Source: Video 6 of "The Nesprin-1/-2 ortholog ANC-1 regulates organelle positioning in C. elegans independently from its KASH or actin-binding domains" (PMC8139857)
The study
The authors use the large hypodermal syncytium of C. elegans, hyp7 (one giant cell with 139 nuclei in the adult), to ask what part ANC-1, an ortholog of mammalian Nesprin-1/-2, plays in the positioning of nuclei and other organelles. They combine mutants and gene editing with live imaging of fluorescently marked organelles.

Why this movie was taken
It is the wild-type reference for mitochondria, to be compared with a matching movie of an anc-1 null mutant. The animal is a live young adult with no anc-1 mutation. Green is mitoLS::GFP, a mitochondrial marker expressed from the col-10 promoter. Single panel, one colour. The caption gives one image every 0.1 s for 10 s; the clock printed in the frames runs from 0 to 4.9 s in the usable part of this file. Scale bar 10 µm.

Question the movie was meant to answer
How are mitochondria arranged in wild-type hyp7, and how, if at all, do their positions relative to one another change over a few seconds in a live animal?

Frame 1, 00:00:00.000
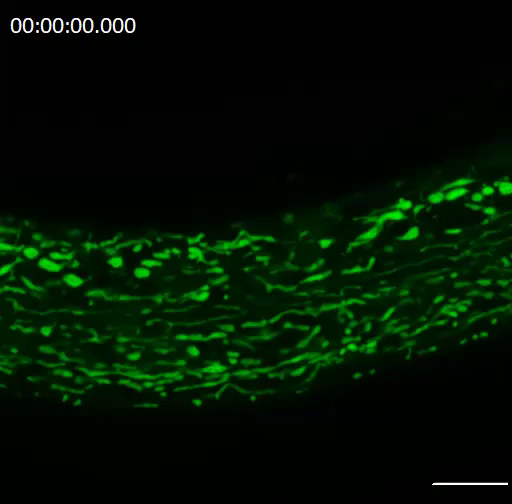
The hypodermal syncytium hyp7 is a thin sheet of shared cytoplasm beneath the cuticle, in which many nuclei, mitochondria and other organelles sit without cell borders to separate them. Each time the worm bends, its body-wall muscles deform this sheet, so organelles need something to hold them in place or they could slide past each other. ANC-1, a giant KASH protein, is known from earlier work to anchor nuclei here, and loss of it also disturbs mitochondria (PMC8139855). This wild-type animal sets the baseline: whether mitochondria keep their neighbours as the living body moves.

At time zero the mitochondria, marked by mitoLS::GFP, are spread throughout the visible syncytium. Most are thin tubules, several micrometres long, lying roughly parallel to the body axis and following its gentle curve. The cause of this alignment is open: larval hyp7 microtubules run around the body over the muscles and form a meshwork at the sides (PMC7755398), so they are not obvious axial tracks, and the shape of the thin cytoplasm is an alternative guess. Along one margin there are also thicker, rounded mitochondria about 2 µm across, and short dots lie near the opposite edge, some of which may be tubules cut by the focal plane. Dark gaps between the mitochondria probably hold nuclei or other unlabelled organelles. One frame shows order but not anchorage; that test needs movement.

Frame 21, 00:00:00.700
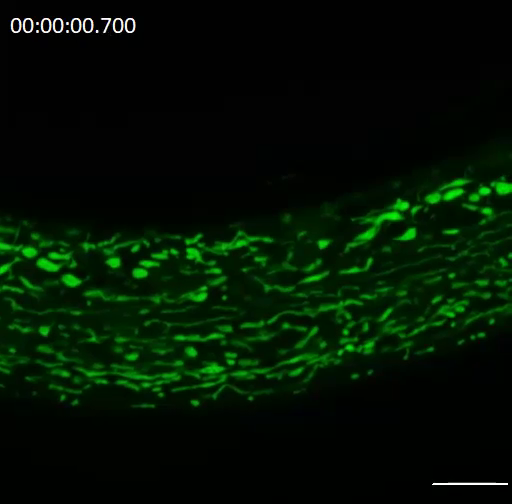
The mitochondria move together as the worm's body shifts slightly, and none visibly changes neighbours. Over 0.7 s, thin tubules, thick rounded mitochondria and edge dots all slide roughly 0.2-0.4 µm the same way along the body axis. The row of rounded mitochondria at one margin keeps its order and spacing, and the bent and branched tubules keep their shapes, with no clear fission or fusion.

Such a shared displacement across organelles of different sizes is best explained by the whole tissue being carried along, probably by a small muscle-driven movement or drift of the animal. Motors hauling individual mitochondria would be expected to produce differing speeds and directions. The shift may be slightly larger toward one end of the visible body, which would fit slight axial shortening, but the difference is close to what can be resolved.

This is consistent with mitochondria being held in place in hyp7, but the strain is too small to test anchorage: loosely held organelles might also travel together here.

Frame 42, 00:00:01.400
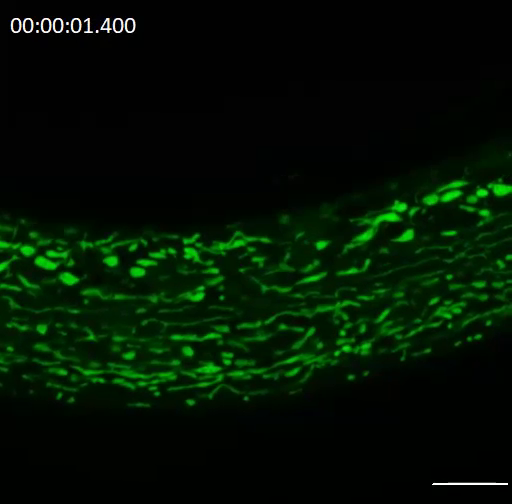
The mitochondria keep creeping together along the body axis, and hyp7 now moves as a slightly turning sheet rather than shifting uniformly. Over 0.7 s, those near the outer side of the bend travel about 0.45 µm and those near the inner side about 0.3 µm, with a gradual change between them. One end of the visible body also swings inward by about 0.2 µm while the other hardly moves sideways. Axial displacement is similar along the body's length, so the tissue is little strained in this interval.

Together the gradients amount to a turn of nearly half a degree, about twice what sliding along the worm's own curve would give, so the body probably slides and pivots at once, carrying the syncytium with it. Motor-driven transport would more likely separate adjacent mitochondria, yet the rounded ones keep their order and the branched tubules keep their shapes, without clear fission or fusion. A few faint tubules change in visibility, probably by crossing the focal plane.

Close neighbours therefore stay together, as expected if an elastic network links them to the cytoplasm. The strain remains small, so the movie cannot yet show how strong that hold is, or that ANC-1 provides it.

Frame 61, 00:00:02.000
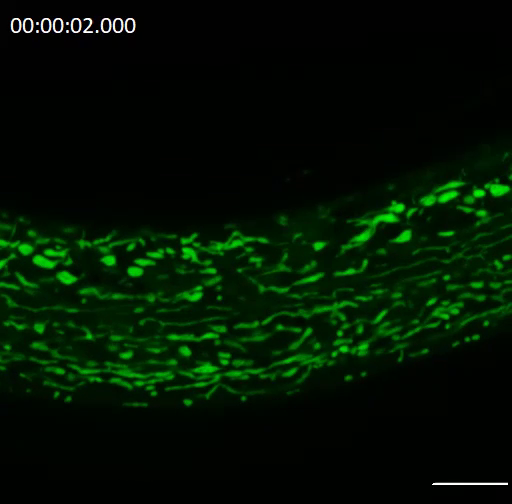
The hyp7 syncytium is still being carried along the body axis, and its mitochondria again travel as one population, about 0.3 µm near the inner side of the bend and just over 0.35 µm near the outer side in 0.6 s. The pace is uneven: the slide is fast at first, almost stops by 1.9 s, and resumes in the last 0.1 s. In that same last step the whole visible sheet moves about 0.05-0.1 µm toward the outer side of the bend, after one end had been drifting slowly inward. The difference across the body is now smaller than in the previous interval, so the extra turning has eased, leaving mostly a slide along the worm's own curve until the sideways step. A small body movement, from muscle or passive, is the likely cause.

Thick rounded mitochondria and thin tubules beside them keep pace despite their different sizes, and the hooked and branched tubules hold their shapes. No mitochondrion visibly overtakes a neighbour, divides or fuses. The absence of independent runs argues against fast motor transport here, though slower transport could escape notice. With so little deformation, the result fits anchorage but does not test its strength.

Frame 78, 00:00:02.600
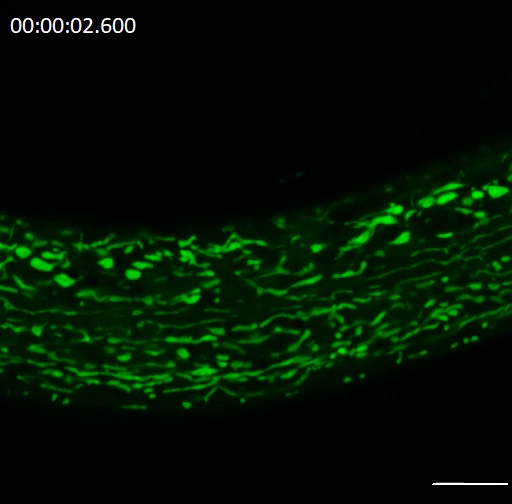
The hyp7 syncytium now shifts sideways as well as along the body axis, carrying its mitochondria with it. Over 0.6 s they move about 0.25-0.3 µm along the axis and about 0.1-0.4 µm toward the outer side of the bend, most at one end of the visible body and least at the other. The sideways shift comes in two short bursts: one at the start of the interval, then a pause, then a sharper one in the last 0.1 s that moves one end by about 0.17 µm. The axial part is now slightly greater on the inner side, the reverse of earlier intervals. Together these small gradients fit the whole body pivoting by about 0.3 degrees, rather than the tissue being stretched. The bursts suggest weak muscle twitches more than smooth settling, but that is a guess. Faint mitochondria also begin to show at the inner margin, as a slight roll of the body or a change of focus would produce.

The thick rounded mitochondria keep their order and spacing, and nearby thin tubules keep their hooks and branches. Even with the changed direction of motion, neighbours do not visibly slip. That agrees with elastic coupling inside hyp7, but a nearly rigid movement puts little load on any tether.

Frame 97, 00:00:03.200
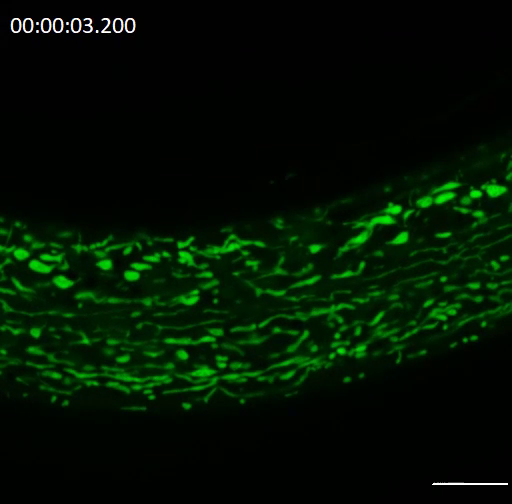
The hyp7 syncytium keeps pivoting, by about a third of a degree or slightly more, while its travel along the axis slows, and its mitochondria turn with it. Over 0.6 s, the rounded mitochondria near the inner side of the bend creep about 0.2 µm along the axis, and those near the outer edge about 0.1 µm. The outward shift is about 0.2-0.25 µm at one end of the visible body and fades to nothing, or a slight inward shift, at the other. Both gradients have the same sense, as in a rotation. Most of this happens in the first 0.2 s, and the tissue then moves little. A brief bout of weak muscle activity probably drives it, although passive movement of the animal is possible.

Within this turning sheet, the mitochondria show no visible jitter of their own: clustered rounded ones keep their spacing, and hooked tubules keep their shapes, without clear fission or fusion. Crowded, viscous cytoplasm as well as tethers could suppress such wandering over so short a time, so this supports mechanical coupling without identifying ANC-1 as its source.

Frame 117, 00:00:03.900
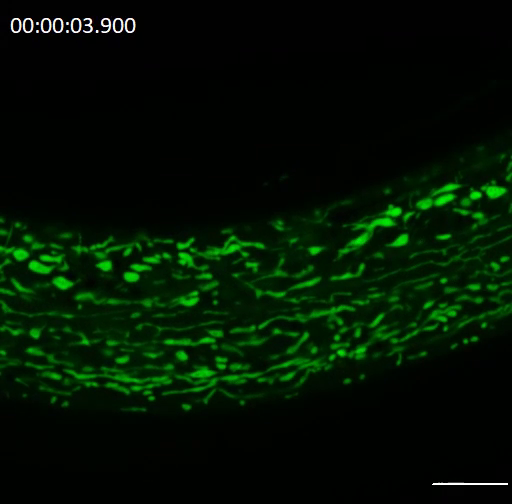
The hyp7 syncytium has almost stopped sliding along the body axis and now shifts toward the outer side of the bend, with its mitochondria following as one population. Over 0.7 s, they move outward by about 0.1-0.2 µm, while axial displacement is near the resolution limit. Most of the shift comes in a short bout between 3.3 and 3.6 s, with near-rest before and after. The end of the visible body that moved least in the earlier pivot now moves slightly farther, so that pivot has ended and may have begun to reverse. A small separate movement of the animal, muscular or passive, fits this better than the last of the same pivot.

Both thick rounded mitochondria and the thin branched network between them are carried equally, and branch points, hooks and spacing persist without clear fission or fusion. A fine tubule becomes visible near the inner margin, more likely by entering the focal plane than by growing so quickly.

Across almost four seconds, then, small movements in changing directions have not visibly reshuffled neighbours. That persistence supports a mechanically coupled cytoplasm, but only the matching anc-1 mutant can show whether ANC-1 is needed for it.

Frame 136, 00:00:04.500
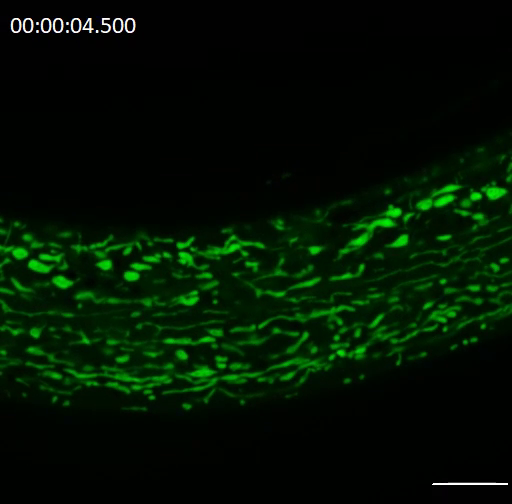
The hyp7 syncytium has come almost to rest, and its mitochondria have stopped with it. Over 0.6 s they move no more than about 0.15 µm, close to the measurement limit. The outward drift has ended: at one end of the visible body the rounded mitochondria edge back toward the inner side of the bend, while at the other they barely move outward, perhaps a very slight rocking of the animal.

This pause strengthens the view that the earlier motion came from the body, since the mitochondria slow as the tissue slows. Fast motor transport at about 1 µm/s, typical in other cells, would carry a mitochondrion roughly 0.6 µm in this time, and none visibly makes such a run. Rounded mitochondria keep their spacing and hooked tubules their shapes; a few thin stretches change in visibility, probably through focus. Stillness alone cannot separate tethering from viscous cytoplasm, so anchorage remains untested under real strain.

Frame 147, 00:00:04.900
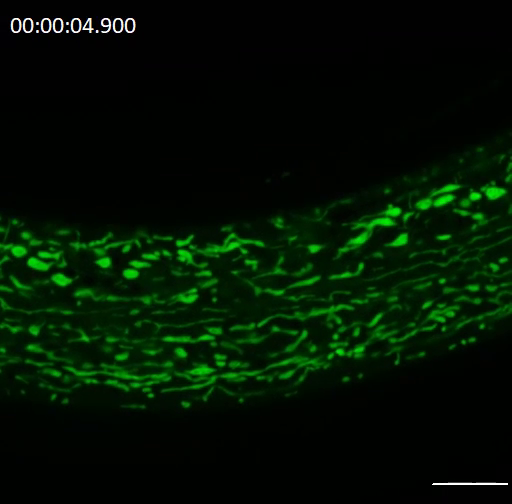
The hyp7 syncytium moves again, swinging toward the inner side of the bend and carrying its mitochondria with it. Over 0.4 s, those at one end of the visible body shift about 0.3 µm inward, those midway about 0.2-0.25 µm, and those at the other end hardly move sideways; all also creep about 0.1 µm along the axis in the original direction. The gradient is smooth along the body and fits a pivot of about a quarter of a degree, opposite to that of 2.0-3.2 s but in the same sense as the slight rocking just before 4.5 s. The near-stop was therefore probably the early part of this return swing rather than the animal settling, with weak body-wall muscle activity a likely driver.

Even through this reversal, the rounded mitochondria keep their order and spacing, and nearby tubules keep their branches and hooks, without clear fission or fusion. Across 4.9 s, wild-type mitochondria thus form a largely axial array that keeps its neighbours as the body slides and rocks. Elastic anchorage fits, but with so little deformation viscous cytoplasm could suffice; ANC-1's part needs the mutant comparison.

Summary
Hyp7 is one shared cytoplasm without cell borders, so its mitochondria must keep their places as the body moves. In this wild-type young adult, mitoLS::GFP shows mostly thin tubules lying roughly along the body axis, with a row of thick, rounded mitochondria near the inner side of the bend and small dots near the outer edge.

From 0 to about 3.2 s the body carried the whole population along its axis, fastest from 0.7 to 2.0 s and then slowing. By 4.9 s the axial total was about 1.4-1.75 µm. The body also turned by fractions of a degree, first one way (0.7-1.4 s), then the other (2.0-3.2 s), then back (by 4.9 s). Outward shifts came in short bouts between 1.9 and 3.6 s, followed by an inward swing from about 4.3 s. Weak muscle activity or passive movement of the animal probably drove this. Throughout, rounded mitochondria kept their order and tubules their hooks and branches, with no clear fission, fusion or independent runs. The cytoplasm therefore moved almost as one body, as expected if its contents are elastically linked, but crowding and viscosity could also explain this.

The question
Wild-type mitochondria form a spread-out, largely axial array, and their relative positions hardly change over 4.9 s. The movie answers this descriptive question clearly for one animal at small movements. While mitochondria travelled about 1.6 µm, near neighbours shifted relative to each other by only about 0.1 µm, part of it from the body's rotation. Rounded ones at opposite ends of the visible body end within about 0.6% of their starting distance, after a passing shortening of similar size near 2.0 s. The 2.6, 3.9 and 4.9 s frames show this holding as the direction of motion changes.

Why they stay put is answered only partly. The tissue was barely strained, so tethering was not truly tested. In the matching anc-1 mutant movie, neighbours shift by about 0.8 µm over the same time, and by more near 2.5 s, when some mitochondria slide several micrometres along the body past others and then partly return. That fits a need for ANC-1, but it is one animal each and the body strains were not matched.

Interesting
1. Mitochondrial form varies within one syncytium: thick and rounded near the inner side of the bend, mostly thin elsewhere, with a few smaller rounded ones. Local cytoplasmic thickness, energy demand or mild stress could cause this. The difference is clear, its cause unknown. Straight and oppositely bent animals, z-stacks and a membrane-potential dye would test whether it follows anatomy, bending or stress.

2. Extra mitochondria become visible beyond the rounded row, at the inner margin, from about 2.0 s and more by 3.9 s, while the opposite margin dims slightly. Gain on one side with loss on the other, starting with the outward shift, fits a slight roll about the long axis that brings more lateral or deeper hyp7 into focus; mitochondria carried in from outside the field account for some at one end, and focal drift or tilt is an alternative. I am sure of the appearance and moderately sure of rolling. Fast volumetric imaging with a cuticle marker would decide.

3. Tubules run mostly along the axis, which could reflect cytoskeletal tracks or confinement between muscle and cuticle. Microtubules are not an obvious guide: in larval hyp7 they run around the body over the muscles and form a meshwork at the sides (PMC7755398), and the paper's wild-type adult microtubule movie shows much meshwork, with axial bundles in places. The alignment is clear, its cause a guess. Imaging mitochondria with labelled microtubules, then depolymerising them acutely in hyp7, would separate the two.

